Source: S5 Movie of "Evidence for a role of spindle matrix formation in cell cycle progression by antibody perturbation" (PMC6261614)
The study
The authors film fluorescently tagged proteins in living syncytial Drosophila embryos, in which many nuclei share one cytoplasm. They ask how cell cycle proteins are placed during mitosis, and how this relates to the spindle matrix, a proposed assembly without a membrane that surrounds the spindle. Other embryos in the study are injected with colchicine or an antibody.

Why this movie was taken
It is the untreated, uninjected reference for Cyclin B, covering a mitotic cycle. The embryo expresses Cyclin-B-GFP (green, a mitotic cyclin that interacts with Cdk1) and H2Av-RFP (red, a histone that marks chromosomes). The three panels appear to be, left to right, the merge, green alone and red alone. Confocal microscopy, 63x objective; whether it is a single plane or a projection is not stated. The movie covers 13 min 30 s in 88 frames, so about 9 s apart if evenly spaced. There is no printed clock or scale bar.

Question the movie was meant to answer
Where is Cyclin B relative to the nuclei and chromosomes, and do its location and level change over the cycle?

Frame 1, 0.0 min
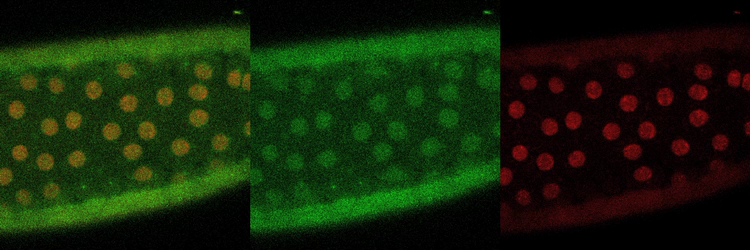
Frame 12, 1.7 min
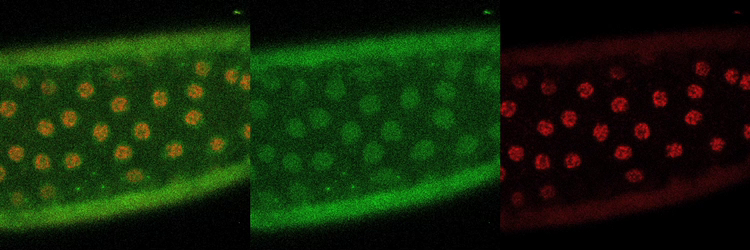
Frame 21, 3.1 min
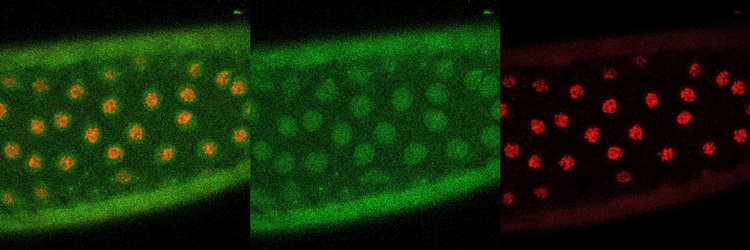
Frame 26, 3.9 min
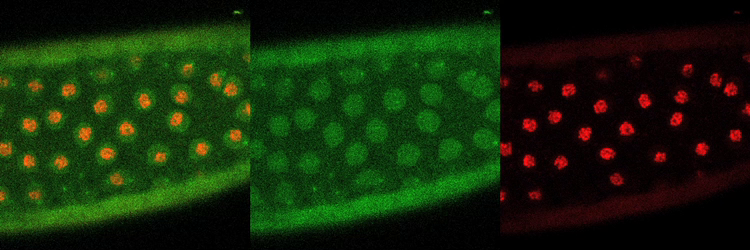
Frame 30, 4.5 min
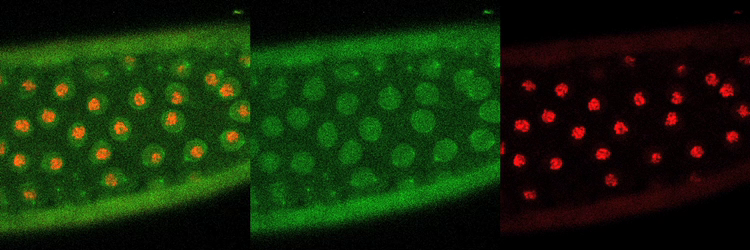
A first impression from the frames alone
The nuclear sheet shuttles in step with the cycle: away from the leading end in prophase, halt in prometaphase and metaphase, reversal at anaphase, recoil in interphase. Seen: followed nuclei in the far half drift toward the far end from the start, faster in late prophase (about 3 to 5 min). They stop at about 5.7 min, when domains begin to lose their round outline, and barely move until about 8.4 min. They then move toward the leading end as anaphase begins there, and recoil toward the far end after about 12.7 min. The final recoil has the same direction as the opening drift, so one cycle may contain a nearly closed back-and-forth movement. The notes describe the drift, the late flow and the recoil separately, but not the halt or the phase relation. Known: in earlier fly cycles, falling Cdk1 activity is linked to cortical contraction that drives cytoplasmic flow. Inference: the halt marks a high-Cdk1 state with a relaxed cortex, and the front of exit sets the flow direction.

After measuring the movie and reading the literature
Fly nuclei sway back and forth each division
In a fly embryo whose nuclei share one cytoplasm, the whole sheet of nuclei drifts slowly one way before division, nearly stops, surges the other way as the chromosomes separate and then starts to swing back, a motion that is mostly already described.

Three parts of the first reader's account fail or stay untested. The reversal is not tied to local anaphase, the loop is not shown to close, and the proposed cause cannot be tested here because there is no cortex, myosin or Cdk1 sensor.

The movement itself is real. The debris outside the embryo and the embryo outline stay in place within about 1-2 px, while nuclei travel over 100 px. The end that divides first is on the right. The sheet drifts away from that end, fastest at 8-11 px/min at 3.3-4.3 min, and covers 30-40 px. It slows to about 2-2.5 px/min without stopping. It turns round at 6.9 min on the right and 7.8 min on the left, surges toward the leading end at up to 54-57 px/min, and begins to swing back at 12.5-12.8 min. These steps sweep from right to left like the mitotic wave. The turn comes 1.6-2.2 min before local anaphase and 1.0-1.2 min before local Cyclin B peaks, in all three thirds of the field. The movie ends with nuclei 86-91 px beyond where they began.

Other embryos give a mixed verdict. A surge at division appears in 6 of 6 divisions in 5 embryos. An opposite drift beforehand appears in 4 of 5 embryos, but it is fastest in prophase in only two. In the Polo embryo it is fastest in prometaphase, when the claim predicts a halt; in S17 it is about 7 px; the control-antibody embryo shows none. The Greatwall embryo keeps moving in metaphase. Recoil is weak in S12 and nearly absent in S17. None of the four other dividing movies shows the full sequence with the claimed timing, and an arrested embryo also wanders by tens of pixels.

A lead over the local Cyclin B peak argues against a purely local trigger, though earlier dividing nuclei outside the frame could pull the sheet. Cortical flows of cycles 4-6 are reported to become much smaller from cycle 7.

The source paper does not discuss the motion. The literature does. PMC8641897 describes nuclei moving to the poles after anaphase begins and partly returning. PMC3813724 describes collective displacements after both metaphase and anaphase onset, following the wavefront. What may remain is a small wind-up of uncertain timing. Whole-embryo tracking aligned to local envelope opening, with both ends in view, would decide whether it is general.

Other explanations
Not mutually exclusive.
Stage drift, rolling or registration artefact: about 0.02 in S5; speck and outline are fixed.
First reader's mechanism (halt = high-Cdk1 relaxed cortex; exit front sets direction): about 0.1. Its needed tests (myosin, Rho or Cdk1 sensors, inhibition, a wave started at the other end of the same embryo) cannot be run here. FOR: the surge goes to the end that divides first where I could judge that by eye (S5, S12, S15, S17). AGAINST: reversal 1.0-1.2 min BEFORE local Cyclin B peak; fastest drift in prometaphase in S12; motion in metaphase and a first turn-round before envelope opening in S15; cortical flows become much smaller from cycle 7 (PMC10645513). An earlier Cdk1 fall off-frame could rescue it.
Spindle elongation or density spreading drives the late surge: about 0.6, untested. FOR: peak speed in late anaphase/telophase. AGAINST as sole cause: motion toward the leading end starts in local metaphase.
Opening drift is the tail of the previous recoil: about 0.1; it speeds up from about -3 to -10 px/min after 1.5 min, though the first minute could be a tail.
Opening drift is unspecific wandering: about 0.35; FOR: S8 drifts comparably when arrested, S3 lacks it, S17's is about 7 px, phase varies. AGAINST: direction is away from the leading end in 4 of 5 embryos, S5 included.

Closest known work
Nearest opened: PMC8641897 (passages): H2Av-GFP light-sheet, cycles 11-14; after anaphase onset nuclei move to the poles and partly return, first half faster than second. Same: direction, wave link, partial return. Differs: passages read start at anaphase onset and give no opening counter-drift.
PMC3813724 (opened): collective displacement after metaphase onset and again after anaphase onset, long-axis 'breathing mode', following the wavefront. Same: two-step motion with settling between. Differs: the text does not state the direction of the first step, and displacement follows the onset; in S5 the drift starts in prophase. I could not view its Fig 1e-f.
What is left as new after both: only the prophase start of an opposite drift (2 of 5 embryos, S5 and S15) and a turn-round before anaphase.
Lv et al. 2020 Curr Biol, 'The Emergent Yo-yo Movement of Nuclei...': not opened; known only through its summary in PMC8641897.
PMC10645513 (passages opened): cortex-driven flows in cycles 4-6, much smaller from cycle 7.
PMC6499673 (Deneke 2019): not in the open collection.
PMC5636809 (starfish Cdk1 gradient, contraction waves): search abstract only.

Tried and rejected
Stage drift rejected by speck and outline. Nearest-neighbour tracking failed at about 10-11.5 min because steps exceeded its 6 px limit and nuclei split; replaced by windowed correlation, which recovers the visible fast flow and so is a positive control for the slow phase. Local strain fits alternate in sign during interphase to prometaphase, so they give no support for 'the leading cortex relaxes first'; the sheet spreads at about 0.02/min from metaphase to anaphase. Low Greatwall correlations (0.38-0.67) at 15-16 min make that peak speed unreliable. S15 also drifts at about -11 px/min in its first minute and turns round twice, which does not fit one clean sequence. In S3 I could not see the leading end by eye; the order of motion suggests left. S8 shows an abrupt step near 13 min, not interpreted. The colchicine movie was not opened (five-movie limit spent), so microtubule dependence is untested. Anaphase onset was timed by eye. No tool calls remained for further tests.

